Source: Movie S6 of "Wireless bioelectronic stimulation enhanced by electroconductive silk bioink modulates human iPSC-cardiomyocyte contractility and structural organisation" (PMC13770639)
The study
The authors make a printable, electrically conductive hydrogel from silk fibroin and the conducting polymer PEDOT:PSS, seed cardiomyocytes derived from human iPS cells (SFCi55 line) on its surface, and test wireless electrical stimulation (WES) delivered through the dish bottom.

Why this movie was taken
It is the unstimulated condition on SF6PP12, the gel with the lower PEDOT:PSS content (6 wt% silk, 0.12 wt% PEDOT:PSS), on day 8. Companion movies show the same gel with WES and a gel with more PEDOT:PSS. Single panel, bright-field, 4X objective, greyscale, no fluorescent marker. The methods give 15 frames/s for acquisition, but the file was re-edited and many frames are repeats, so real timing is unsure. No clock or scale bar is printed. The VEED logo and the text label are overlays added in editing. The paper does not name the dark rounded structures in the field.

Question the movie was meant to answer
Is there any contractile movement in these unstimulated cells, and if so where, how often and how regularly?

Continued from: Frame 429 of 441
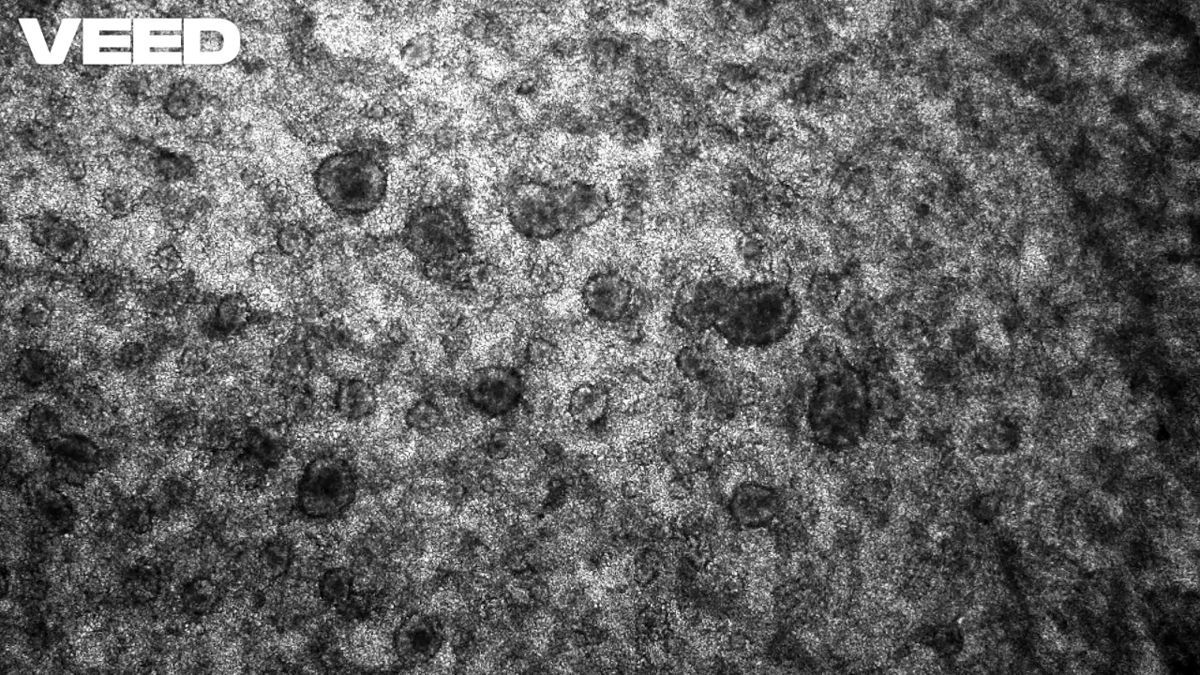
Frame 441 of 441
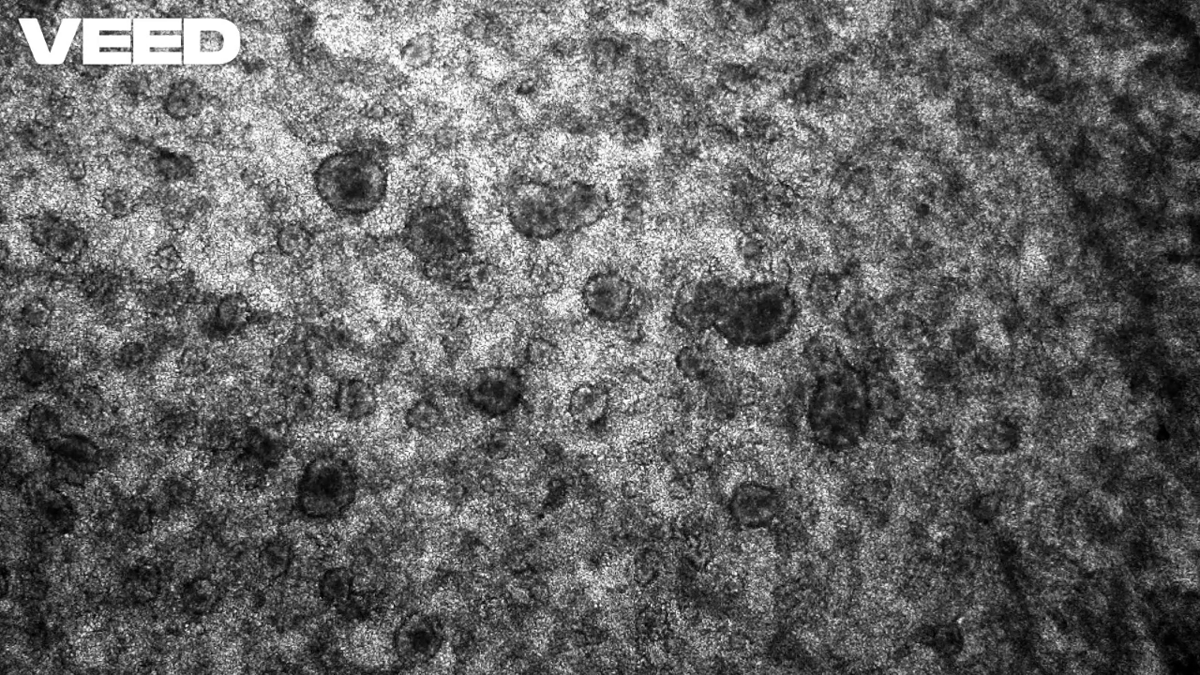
Most cardiomyocytes are between beats as the movie ends. The central clusters hold their relaxed shapes, the cored cluster finishes letting go, and a small dark cluster beside the pale ring-like one is still relaxing; a few small clusters in the grain are only starting to move. The cells at rest would have low cytosolic calcium while their pacemakers drift back toward threshold. This stretch holds only about three new pictures, a fifth of a second, so it does not show that beating has stopped.

Over the clip the central clusters contract three times, about two seconds apart, and the cored cluster and some neighbouring groups four times. The rimmed and cored clusters do beat, with smaller excursions than the lobed one. Spontaneous activity is thus widespread and fairly regular within each group, but uncoordinated between groups. The margin, where few clusters are resolved, shows little movement. What carries excitation inside a group, and what blocks it between groups, cannot be read from contraction alone.

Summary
Cardiomyocytes derived from iPS cells, without WES, beat on their own throughout this movie. Spontaneous depolarisation raises calcium, the sarcomeres shorten, and calcium removal lets them relax. The dark bodies, most of which now look like living contractile clusters, beat in separate groups that take turns. The central group (ragged-edged, lobed, rimmed and paired clusters) contracts from about frames 117, 246 and 370. The cored cluster contracts near frames 27, 151, 276 and 400, a broad patch beside it near 57, 164, 267 and 387, and the elongated dark cluster near 70, 216 and 361. Movements are tiny: the lobed cluster, the strongest, shortens by about 3 percent. The surface between some clusters moves with them.

New pictures come only about every four frames, roughly 103 in all. At the stated 15 acquired frames/s the clip therefore spans about 7 seconds, not 29. The pictures do not loop, and there is no whole-field shift or drift to explain the movement.

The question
Yes, there is contractile movement, and it is widespread. It is spread over most of the field except the dark margin. Comparing frame 105 (rest) with 126 (contracted) shows the central group best.

Most regions beat every 103 to 163 frames, typically about 128, or close to once every two seconds (about 30 per minute) if each new picture is one acquired frame. A few run slower, near 175 to 200 frames. Each contraction lasts about 25 to 30 frames at half height, just over 0.4 second. Within a group the rhythm is fairly regular: 129 and 124 frames in the centre, 124, 125 and 124 in the cored cluster. Between groups it is not shared. The absolute rate depends on the assumed acquisition rate, and two to four beats per group are too few to judge long-term stability.

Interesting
First, neighbours can be uncoupled. The cored cluster and the patch touching it beat with a lag that changes from about 30 to 13, then -9 and -13 frames, so one clearly does not drive the other. A missing gap-junction bridge is my guess, with high confidence in the drift and low confidence in its cause. Calcium imaging with connexin 43 staining of that border would test it. In the companion movie of the same gel with WES, moving regions across the field start within about 13 frames of one another, which suggests that stimulation can impose a common beat; the field is different, so this is a comparison of single examples.

Second, the central group contracts in a consistent order, with the paired body trailing the lobed cluster by about 4 to 9 frames (one or two acquired pictures). Spread through thin bridging cells is likely, since the surface between clusters moves too. Mechanical pull is an alternative, because cardiac spheroids not in contact synchronised through a shared movable surface (PMC8313529), and fibroblasts can also link cardiomyocytes electrically (PMC3123623). Confidence in the order is moderate, as the lag is near the picture interval. Faster calcium imaging, cutting between clusters, gap-junction block and a non-conductive silk control would separate these routes.

Third, the pale ring-like cluster beats near frames 14 and 216 and not again by frame 441, although a third beat was due near 418. It may be an irregular or weakly excitable pacemaker. Confidence is low with two beats; a recording of a minute or more would settle it.

